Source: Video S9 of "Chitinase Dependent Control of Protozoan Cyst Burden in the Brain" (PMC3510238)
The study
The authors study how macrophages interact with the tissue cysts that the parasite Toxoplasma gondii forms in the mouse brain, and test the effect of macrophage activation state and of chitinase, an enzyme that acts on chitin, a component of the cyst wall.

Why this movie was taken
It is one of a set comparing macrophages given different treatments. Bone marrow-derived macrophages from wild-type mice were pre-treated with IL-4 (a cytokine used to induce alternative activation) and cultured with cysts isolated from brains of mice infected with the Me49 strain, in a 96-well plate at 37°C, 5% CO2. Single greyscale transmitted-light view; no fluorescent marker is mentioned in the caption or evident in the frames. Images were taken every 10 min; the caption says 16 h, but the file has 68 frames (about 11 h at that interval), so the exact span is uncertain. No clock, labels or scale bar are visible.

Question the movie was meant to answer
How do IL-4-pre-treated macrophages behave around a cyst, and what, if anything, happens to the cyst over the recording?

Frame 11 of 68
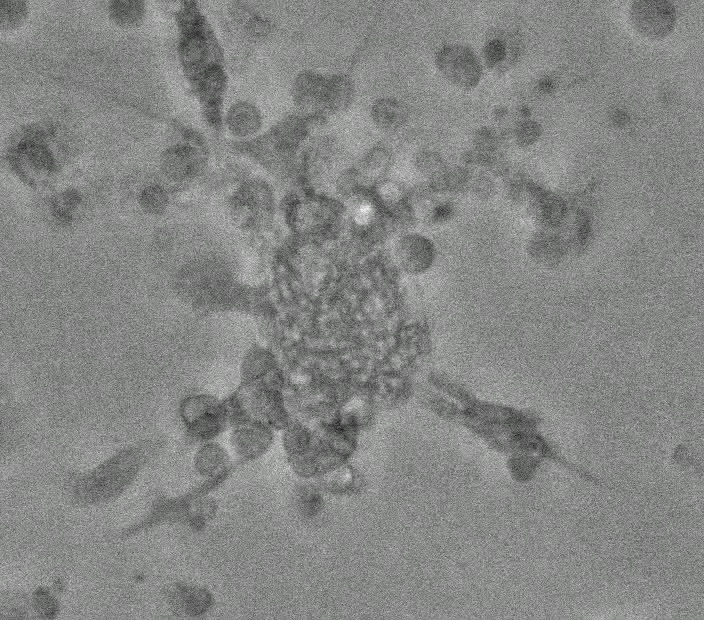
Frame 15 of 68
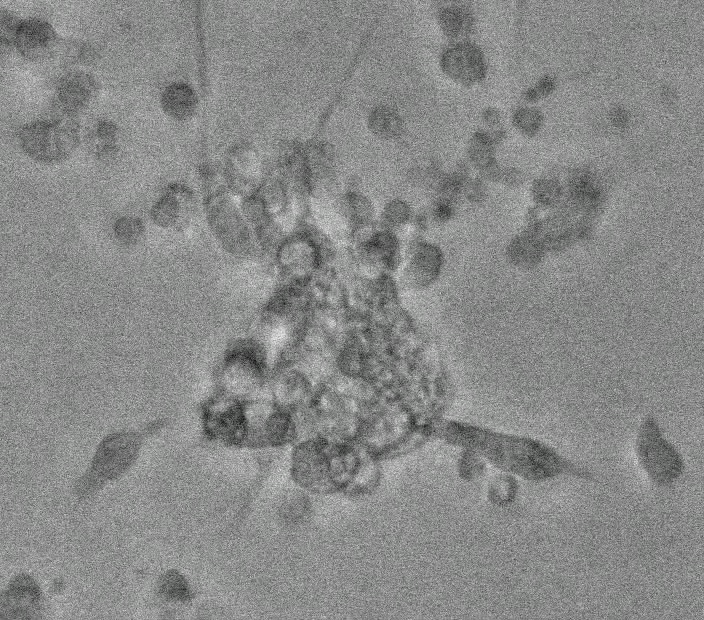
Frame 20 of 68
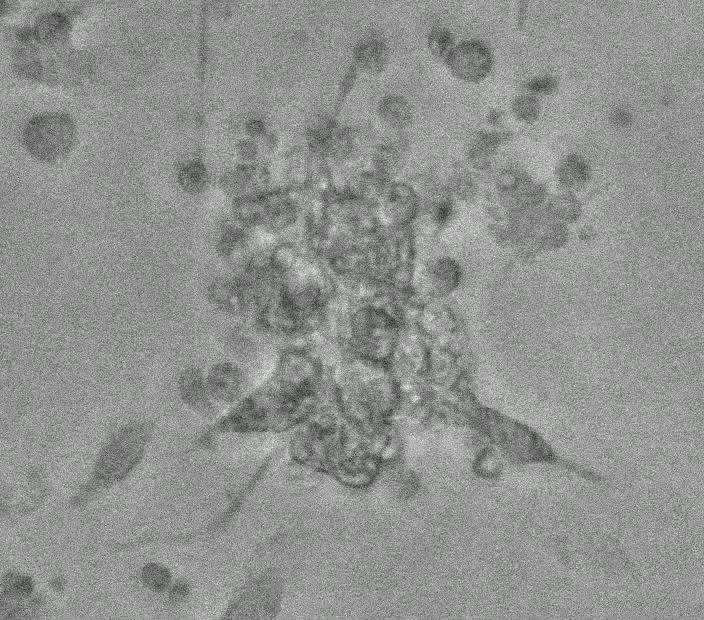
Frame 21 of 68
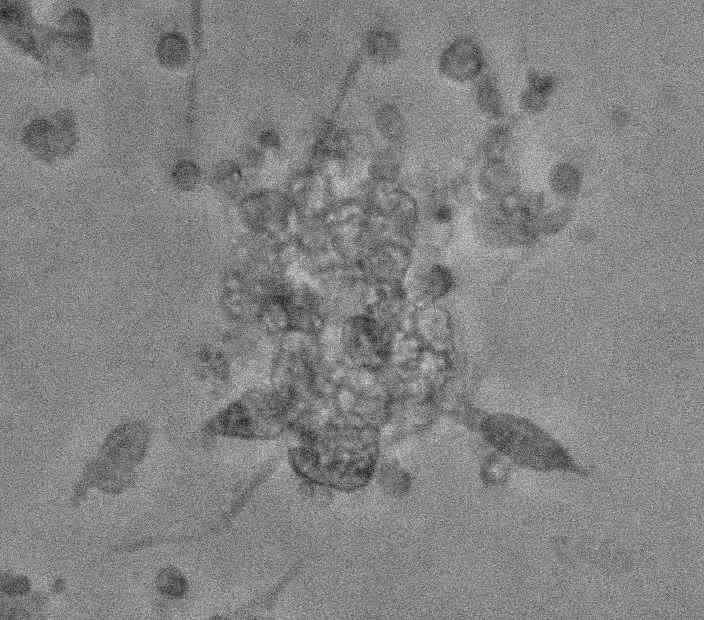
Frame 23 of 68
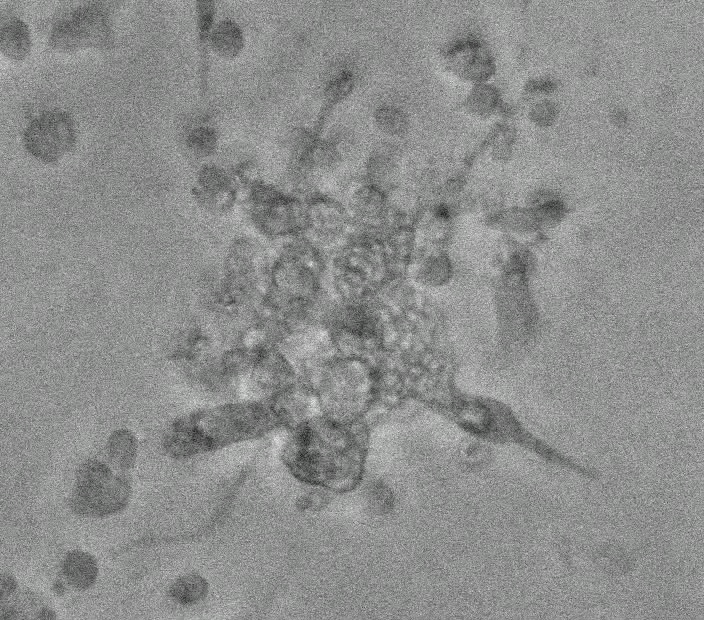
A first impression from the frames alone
The presumed cyst collapses soon after macrophages grip it from several sides, then is replaced by a mosaic of cells with no burst cloud. Seen: by frames 11-12 processes reach the body from the lower corner, the opposite flank and above, and its margins look smooth and dark. By frame 14 the granular area is narrower. Pale gaps have opened, and by frames 15-16 thin dark outlines stand off from the granular material. By frames 18-21 no coherent body remains, only rounded vesicle-filled cells and granular patches. Inference: multi-sided traction may split or deflate a wall already weakened by enzymes, and the contents are then taken up locally instead of being spilled. This would be a mechanical step in cyst destruction, separate from pure enzymatic lysis. Macrophages sliding over the cyst could look similar.

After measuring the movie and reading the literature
Clustered macrophages take apart a parasite cyst
In this one movie a grainy mass, presumably a Toxoplasma cyst, that macrophages touched from the first frame breaks into a patchwork of rounded cells without an obvious spill, which is the macrophage-driven cyst breakdown the paper already reports; a separate pulling step was not tested.

What cannot be tested comes first: these movies have no wall stain, no myosin block and no 3D stack, so neither traction as a cause nor engulfment of the contents can be shown.

What is seen, in one cyst, is a change of state. A fine-grained body stays coherent until frame 12, thins between pale gaps at frames 13-15, and by frames 17-21 gives way to rounded, vesicle-filled cells. Its largest granular patch falls from a median of 11,025 px to 4,105 px (p = 0.001, frames autocorrelated). A looser threshold shows only a trend (p = 0.06), and the patch briefly returns at frame 25. Focus and drift are steady.

The first reading overstates two points. Cells touch the body from frame 1 and from about three sides by frame 3, so collapse does not promptly follow gripping, although contact does peak at about four sides in frames 9-11. Granular material also persists at the right flank. The body lacks the smooth rim of cysts elsewhere and may have been damaged already.

Breakdown was seen in 3 of 3 wild-type macrophage cysts examined (S9, S6, S10) and in 0 of 3 controls (no macrophages, S2; AMCase-null, S7 and S11). In S10 the red parasite signal drops 89% between frames 7 and 13 as the body splits into clumps among green cells. Red stays largely within the cluster, but roughly a tenth of the lost signal spreads faintly outward, so 'no spill' should read 'little visible spill'. In S11 the cyst stays one clump in 30 of 30 frames although cells press on several sides.

The paper already describes macrophages 'pulling at the cyst wall' and reports that pulling continues under allosamidin while most cysts survive. Pulling is thus not sufficient; whether it is necessary is untested. The S3 legend even describes bradyzoites moving towards or into an attached macrophage. Bradyzoites inside phagocytes at destroyed brain cysts and force damage to hyphae are known elsewhere.

What remains unremarked is a contrast: a visible cloud with added chitinase (Fig 4B) against a compact mosaic with macrophages alone (Fig 4C). It rests on few cysts. The event is real and already reported; its mechanical gloss is untested.

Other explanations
1. Traction as a distinct, rate-limiting step: about 7%. For: contact rises to about four sides at frames 9-11, just before frame 13, in 1 cyst. Against: two- to three-sided contact from frames 1-3 without collapse; S11 shows multi-sided contact without collapse; allosamidin cultures 'pull' without lysis in most cysts. This says pulling is not sufficient; whether it is necessary is untested.

2. Macrophages sliding over an intact cyst (occlusion): about 10%. For: new cells appear over the body in frames 13-16 and a granular patch returns at frames 22-25. Against: no round body re-emerges by frame 66.

3. Cyst already ruptured, or body partly a host-cell aggregate, at frame 1: about 25%, overlapping with the best explanation. For: angular, rimless, bright granules. Against: coherent grain to frame 12 and the paper's use of the movie as a cyst assay.

4. Focus, drift or codec artefact: under 5%.

5. IL-4-specific behaviour: under 5%; S6 and S10, without IL-4, break down too, and the paper reports no IL-4 effect on survival time.

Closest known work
Nearest: PMC3510238 (source, opened, checks, figures above). Same: pulling, clustering, chitinase-dependent lysis, pulling without chitinase activity leaving most cysts intact, bradyzoites passing towards or into a macrophage (S3). Left as new: only the observation that contents mostly stay within the cluster in the cysts seen here, and an untested mechanical idea.

PMC7159899 (opened): in mouse brain, microglia and macrophages accumulate around and within deteriorated cysts and many bradyzoites lie inside them (citing the group's earlier work). Different: in vivo, fixed, started by perforin-dependent CD8 T cells.

PMC8053999 (opened): macrophages fold and damage fungal hyphae with actin and myosin II; blebbistatin reduces folding. Different: internalised hyphae, no cyst.

Other hits were seen as titles and openings only.

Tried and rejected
Granular-texture segmentation across movies: it does not follow the visible cyst in S6 or S7, so used within S9 only; its first version dips at frames 6-8 with the body visible and rebounds at frame 25. Cluster area (45,962 to 71,942 px, frames 1-21) includes arriving cells, so not used as cyst size. Green under red in S10 rises from about 0.65-0.75 to about 1.0, but is 2D and confounded by clustering, so not taken as engulfment. The green-poor-pixel test is limited: before rupture it reads up to 0.10 in S10 and, with an intact cyst, 0.29 in S11 frame 11, so it depends on green background. Contact counts were by eye, unblinded. S10 cadence is uncertain (30 frames for a stated 16 h), so its loss is given in frames. A check returned no output and was repeated as a check.

